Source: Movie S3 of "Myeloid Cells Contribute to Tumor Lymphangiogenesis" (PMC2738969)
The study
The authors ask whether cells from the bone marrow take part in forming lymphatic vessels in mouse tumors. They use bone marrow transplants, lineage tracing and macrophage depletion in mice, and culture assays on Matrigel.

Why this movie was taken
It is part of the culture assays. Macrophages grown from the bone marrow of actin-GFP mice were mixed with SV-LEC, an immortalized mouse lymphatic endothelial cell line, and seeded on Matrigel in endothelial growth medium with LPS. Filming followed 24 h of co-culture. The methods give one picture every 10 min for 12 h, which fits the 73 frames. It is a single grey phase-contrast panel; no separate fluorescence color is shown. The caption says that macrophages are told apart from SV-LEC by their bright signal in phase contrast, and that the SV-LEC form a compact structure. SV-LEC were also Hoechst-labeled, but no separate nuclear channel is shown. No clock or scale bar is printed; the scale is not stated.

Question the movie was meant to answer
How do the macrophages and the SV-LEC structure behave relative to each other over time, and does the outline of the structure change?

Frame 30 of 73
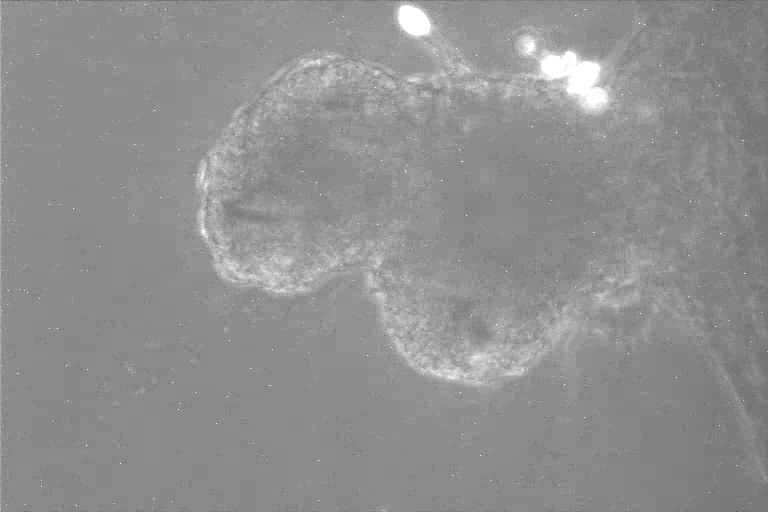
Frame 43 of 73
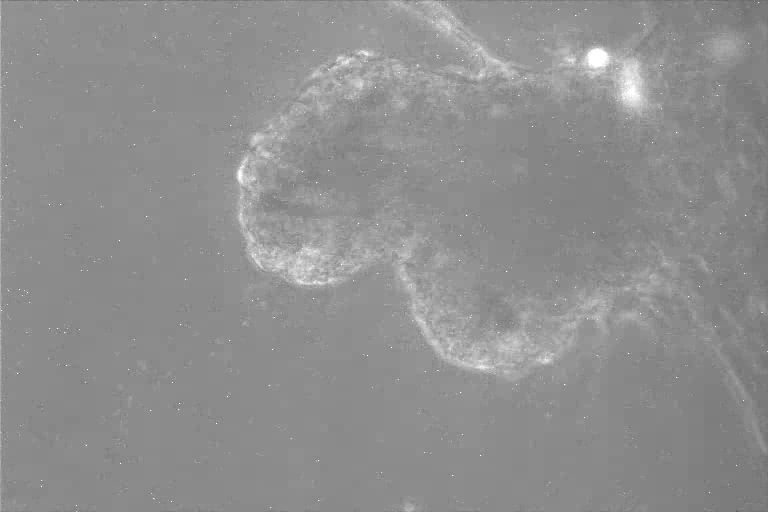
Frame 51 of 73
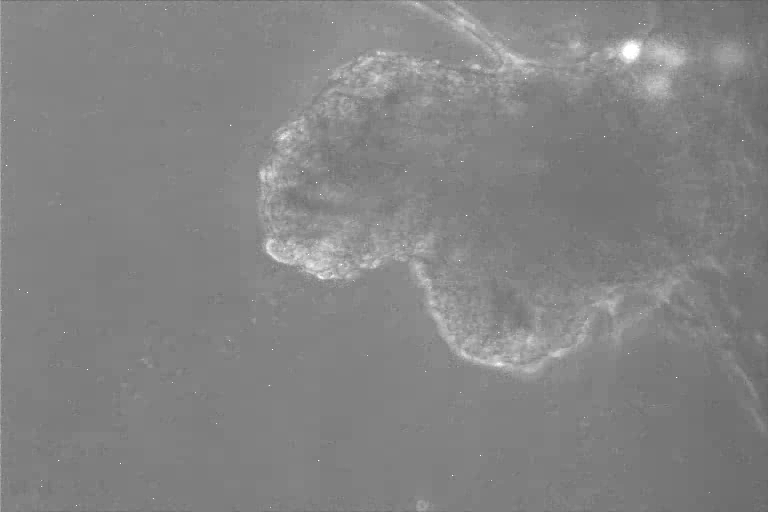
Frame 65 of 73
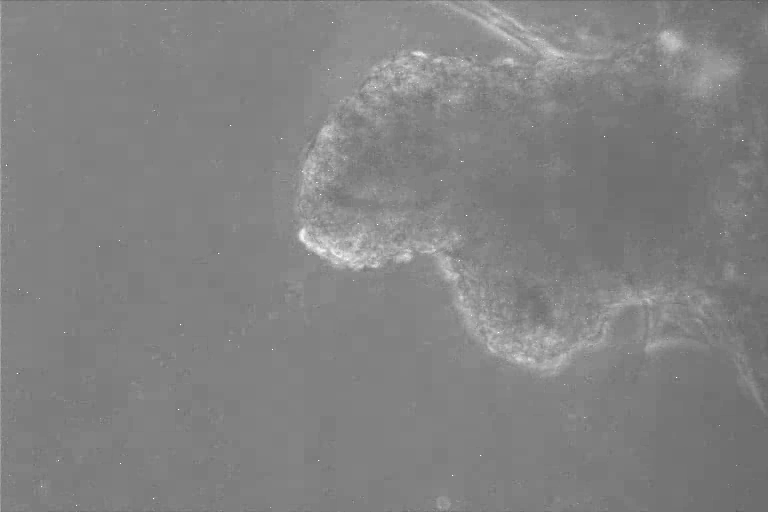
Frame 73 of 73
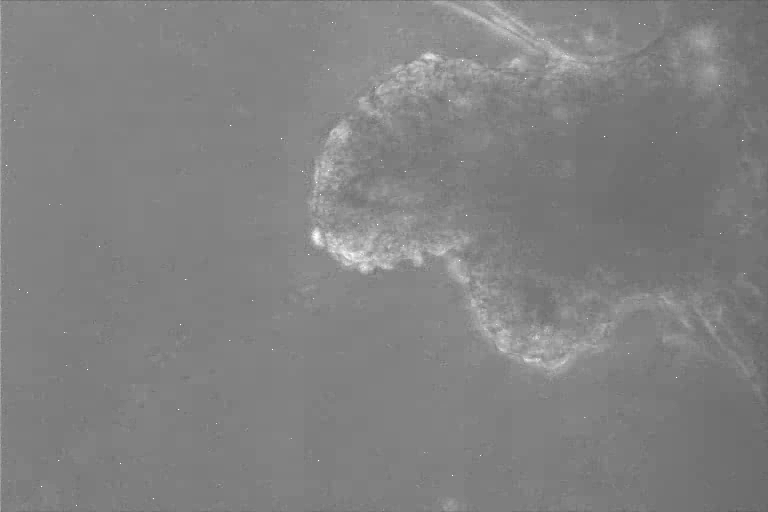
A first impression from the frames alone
Projection shows two parallel contours late in the movie, as a tube or paired cords might. Seen: the tether starts as one thin stalk (about frames 21-30) and thickens. By roughly frames 56-73 it shows two or more parallel bright lines with a darker band between them, running to the edge of the field. The notes describe its growth and persistence but not this structure. Inference: SV-LEC may have moved along the strand and formed a double-walled or hollow cord, or two cords side by side. A track first held by a macrophage would then have become an endothelial structure. A bundle of matrix fibres or phase-contrast edge halos could look the same.

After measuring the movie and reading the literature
Strand behind a macrophage is two-edged from start
The one strand trailing a macrophage out of a lymphatic cell clump does show parallel bright lines, but they are there from its first frames, and the source paper already shows a row of cell nuclei behind the macrophage; whether the strand is hollow cannot be told.

Whether the strand is hollow cannot be tested here: there is one strand, one focal plane, no section and no dye. What can be tested is whether the parallel lines exist and when they begin.

A bright macrophage leaves the rim of a compact mass of lymphatic endothelial cells (SV-LEC) and moves to the edge of the field, with a strand behind it. The first reader saw a thin stalk that late in the movie came to look like a tube or paired cords.

The lines are real. In frames 36 to 73, 221 of 228 cross-profiles of the strand show two or more ridges, against 3 of 318 in empty gel and 24 of 228 in the texture of the mass. Near the top of the field they are found in 38 of 38 frames.

The timing is wrong. In frames 21 to 25, when the stalk first shows, 15 of 15 profiles already have two ridges; for frames 21 to 34 it is 36 of 42, or 27 of 42 at a stricter threshold. The kymographs show the lines emerging directly behind the macrophage.

Some measurements go against a simple tube of fixed width. Early spacing varies from 6 to 25 pixels, mid-strand is narrow or unclear around frames 46 to 55, and 99 of 228 late profiles have three or more ridges. An extra line appears near the base from about frame 57, so some late change is real. Only near the top of the field is the spacing steady, about 15-19 pixels.

The paper answers part of what the strand is. Its legend says SV-LEC follow the macrophage in a tube-like structure, and Figure S8B shows about four nuclei in a row between the mass and a green cell. Cords in Figure 6D have nuclei mostly in single file. So SV-LEC in the strand is already published, and a bundle without cells is very unlikely. The simplest reading is a cellular cord with bright borders, or a few bundled cells. That the macrophage causes it is untested: SV-LEC alone also form cords (Figure 6D i). The two other movies are fixed tissue and cannot test any of this.

An empty channel made by the macrophage and filled later is not excluded, because S8B has a stretch behind the green cell without visible nuclei. Focus or weak dye would look the same. Matrix tunnelling by lymphatic endothelial cells (PMC3141733) and by myeloid cells in Matrigel (PMC3578809) is already reported. What is left as new is a small description, and the interest is low.

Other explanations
1. Separate cords or cell processes, cross-linked (about 20%). For: three or more ridges in 99 of 228 late profiles; Y/X pattern; gap near background at row 8. Against: a single row of nuclei in S8B, though processes carry no nuclei. It overlaps with the best reading.
2. Hollow endothelial tube, or a channel in the gel with bright walls (about 12%). For: edges at once behind the macrophage; a stretch behind the green cell in S8B without visible nuclei. Against: inner lines; spacing varies from 6 to 25 px early; no section or dye; weak Hoechst or focus can empty the stretch.
3. Fibre bundle without cells (about 2%). Against: nuclei in S8B.
4. Halo only (about 1%). Against: no lines beside the brighter macrophage (5 frames only); lines branch and move with the strand.
5. Thin macrophage tether later turned into a double-walled structure: came out against, since 15 of 15 profiles in frames 21-25 already have two ridges. A later widening of mid-strand remains possible.

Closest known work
PMC2738969 (source, opened): nearest. Same strand and same claim that SV-LEC follow the macrophage. Left as new: only the description of the lines and that they are there from the first frames.
PMC3141733 (opened, passages): lymphatic endothelial cells align in cords and tunnel through matrix before a lumen forms, by electron microscopy; no macrophage leader in the passages read.
PMC3578809 (opened, passages): bone marrow CX3CR1+ cells tunnel through Matrigel and form tube-like structures with clear lumen; no lymphatic cells following in the passages read.
PMC3430523 (opened, passages): review of macrophages as lymphatic endothelial progenitors; no track structure in the passages read.
PMC9600603 (opened): returned passages did not address lumens; not used.
PMC2714200 (vascular guidance tunnels): could not be opened; known only from a citation in PMC3141733.

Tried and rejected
Late onset from one thin stalk: rejected, 36 of 42 early profiles have two or more ridges. Noise or compression: rejected by empty gel, 3 of 318 and 0 of 160. Mass texture: 24 of 228, far below the strand. Halo of the bright cell: no flanking lines in 5 frames. Bundle without nuclei: rejected by S8B. My own first claim of near-constant calibre: withdrawn except near the top of the field. Lower-right cord as control: inconclusive. First registration attempt failed on a library error, replaced in a check.

